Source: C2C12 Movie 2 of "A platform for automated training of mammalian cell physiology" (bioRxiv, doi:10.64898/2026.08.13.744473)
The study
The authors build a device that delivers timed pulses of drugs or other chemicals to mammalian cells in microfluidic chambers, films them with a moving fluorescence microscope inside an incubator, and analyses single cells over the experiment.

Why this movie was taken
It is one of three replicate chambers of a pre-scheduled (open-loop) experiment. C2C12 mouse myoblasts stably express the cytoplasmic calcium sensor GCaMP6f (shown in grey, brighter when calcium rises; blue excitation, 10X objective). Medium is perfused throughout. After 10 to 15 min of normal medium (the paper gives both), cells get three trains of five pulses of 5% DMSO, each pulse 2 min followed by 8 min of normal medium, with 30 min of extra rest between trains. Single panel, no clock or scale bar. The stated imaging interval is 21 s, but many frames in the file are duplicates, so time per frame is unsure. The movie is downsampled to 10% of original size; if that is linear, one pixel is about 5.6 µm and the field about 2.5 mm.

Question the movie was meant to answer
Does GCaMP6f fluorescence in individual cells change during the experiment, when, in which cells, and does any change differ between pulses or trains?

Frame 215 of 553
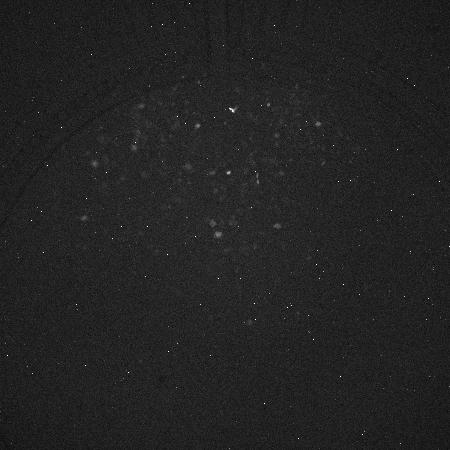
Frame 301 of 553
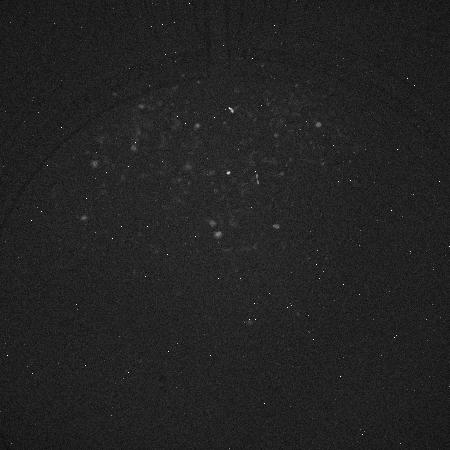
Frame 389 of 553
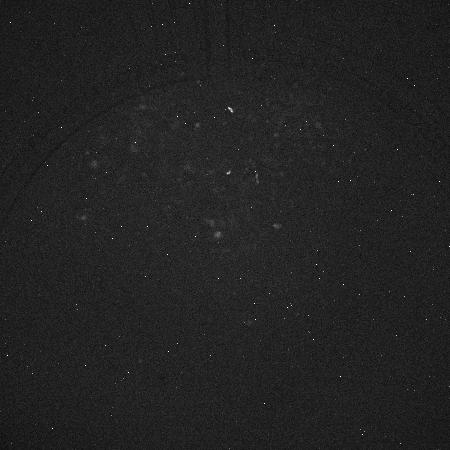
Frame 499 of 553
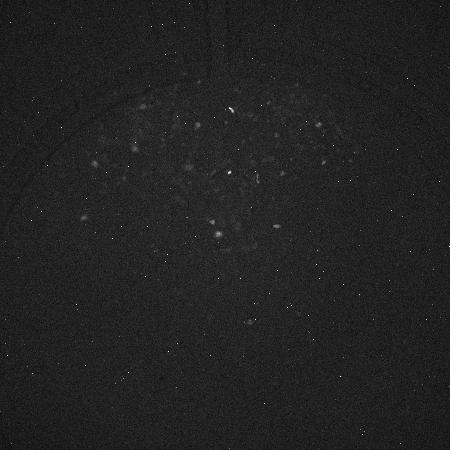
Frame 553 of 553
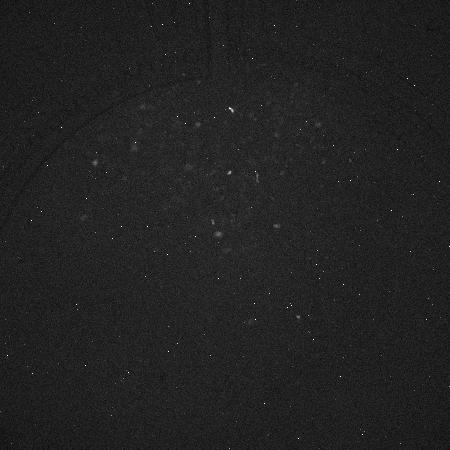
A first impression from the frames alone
Unscheduled firing comes in short bursts with a repeated interval of four to five frames. The recorded lone flashes cluster at 316, 321, 325, then 376, 380, then 537, 541, 546. Every within-burst gap is four or five frames, about 85 to 105 s at 21 s per frame, while bursts are separated by much longer silence. The contact sheets show the flash at frames 316, 458 and 537 without a population rise. Calcium oscillations with periods near a minute or two are known in other cell types, where IP3-receptor release, refilling and entry set the interval. Inference: this is a burst-prone oscillator and not random noise. The background predicts only pulse-driven changes. With few events and coarse sampling, the regularity could still be chance.

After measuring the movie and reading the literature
Calcium flashes keep rhythm between drug pulses
Between scheduled drug pulses, one thin mouse myoblast of 141 bright sites flashes with calcium at an apparent interval of about four frames (near 90 seconds), waxing and waning rather than falling silent, and two sites of 107 in one of two replicate chambers do much the same.

The flashes are real. A thin bright object has two ends that both light when DMSO arrives, but at all eight listed frames only the upper end fires, for one frame, while the lower stays flat. These may be two touching cells or two parts of one; the movie cannot say. Hot pixels, compression, duplicates and motion do not explain it.

Tests that are missing or went against a stronger claim come first. No unpulsed chamber exists, so a DMSO cause cannot be tested. Imaging every 21 s cannot exclude a faster rhythm near 28 or 17 s. No drug was used on any calcium pathway, so the proposed IP3 and refilling mechanism is untested. A steady clock is not shown: 10 of 25 expected beats are missing, strong beats cluster (p=0.032), two of six windows after frame 300 show no rhythm, and the first rest shows none in all three rhythmic cells.

What holds is a preferred interval. The first reader caught the largest flashes; 28 stand above 3 sigma outside pulses, and the weaker ones fall four or five frames apart or at longer gaps. The second rest has a period of 4.21 frames, about 89 s, exceeded in none of 1000 shuffles. Frames 326-375, which contain none of the listed flashes, are rhythmic too (p=0.0003), so the silence between bursts is not silence. Poisson firing fails, as do recovery times of 2 or 3 frames; one close to the interval itself is marginal (p=0.014) and fits the two Movie 1 cells. A noisy oscillator and recovery-limited random firing therefore remain alternatives, as does partial bursting.

The blind scan passes 1 of 141 sites here, this one. Two of 107 pass with flashes in Movie 1, none of 116 in Movie 3, and none of 279 PC3 sites at coarser sampling. Cells were chosen on one rest period; in four later windows 6 of 12 cell-windows are rhythmic against 0.6 expected.

The three cells were quiet before the first pulse, but they were selected late, and site-wide rises are not significant in any chamber (p=0.08-0.18). That idea is only a lead.

The paper mentions spontaneous activity and 'flickering' and overlays the traces in Figure 5B, but Figures 5-8 report no interval. Oscillation is known in mouse myotubes (PMC5080375), and recovery-limited spiking in astrocytes (PMC2917103). This is a new, small case of a known kind.

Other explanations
1. Poisson firing: rejected, 0 of 2000; 0.02.
2. Random firing after a recovery time close to the interval (PMC2917103): 3.5 frames is marginal for the fibre (joint p=0.014), acceptable for both Movie 1 cells (p=0.15, 0.31). Not separable from a noisy oscillator here; 0.3.
3. Discrete bursts, the first reader's view: for, clustered beat heights (p=0.032; also r 0.32, p=0.037 in one Movie 1 cell, but p=0.25 in the other) and non-rhythmic windows 445-466 and 503-523; against, rhythm in 326-375 and 381-408. Slow beating between period and frame rate would also cluster heights (inference). 0.35.
4. Alias of a faster rhythm: cannot be tested at uniform 21 s; 0.3.
5. Device clock: against, 3 of 364 C2C12 sites only and not the adjacent segment; fibre versus Movie 1 cells all |r| 0.19 or less; the two Movie 1 cells share a peak of 0.35 at a 3-frame offset, and all three apparent periods lie at 4.1-4.4 frames, both counted against me; 0.05.
6. Hot pixel, compression, duplicates, motion: rejected; under 0.01.
Probabilities of 2, 3 and 4 overlap; they are not exclusive.

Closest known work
Nearest: PMC5080375 (opened), spontaneous calcium oscillations in most mouse myotubes examined. Same: mouse muscle lineage, unstimulated oscillation. Differs: differentiated myotubes, no DMSO or perfusion.
PMC7646077 (opened): GCaMP oscillations in differentiating human cardiac stem cells, 0.75 falling to 0.31 peaks per min. Same: GCaMP, comparable rate. Differs: tissue, species, transients about 40 s wide against one 21 s frame here.
PMC2917103 (opened): spontaneous spikes as random sequences with a recovery time, from irregular to regular and burst-like; astrocytes and a model. It covers most of the dynamics seen here.
PMC3404987 (opened): DMSO makes hamster fibroblast-like cells permeable to calcium; no oscillation in the passages read.
PMC8718804 (abstract only): blue light alters PC3 motility.
Left as new: only the preferred interval of brief spikes in 3 of 364 C2C12 sites between DMSO pulses. Searches found no paper on that.

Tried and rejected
My first claim of a steady oscillator whose bursts are only sampling: narrowed, since beat heights cluster and 10 of 25 beats are missing. Site-wide rise in flashing: not significant per chamber once flash shape is enforced. First population scan missed the fibre through hot-pixel masking and was discarded; the repeat recovers it. Movie 1 sites (217,93) and (273,258) pass the threshold at lag 3 with no flashes: rejected. Movie 3 (338,167) flashes only late; (223,227) is irregular. All nine PC3 hits inspected: eight have positive lag-1 correlation of 0.2 or more (slow change), the ninth, (129,400), has no flash. Beat-filling in Movie 1 (139,161) is borderline (13 of 25, p=0.052) and its beat heights do not cluster (p=0.25).

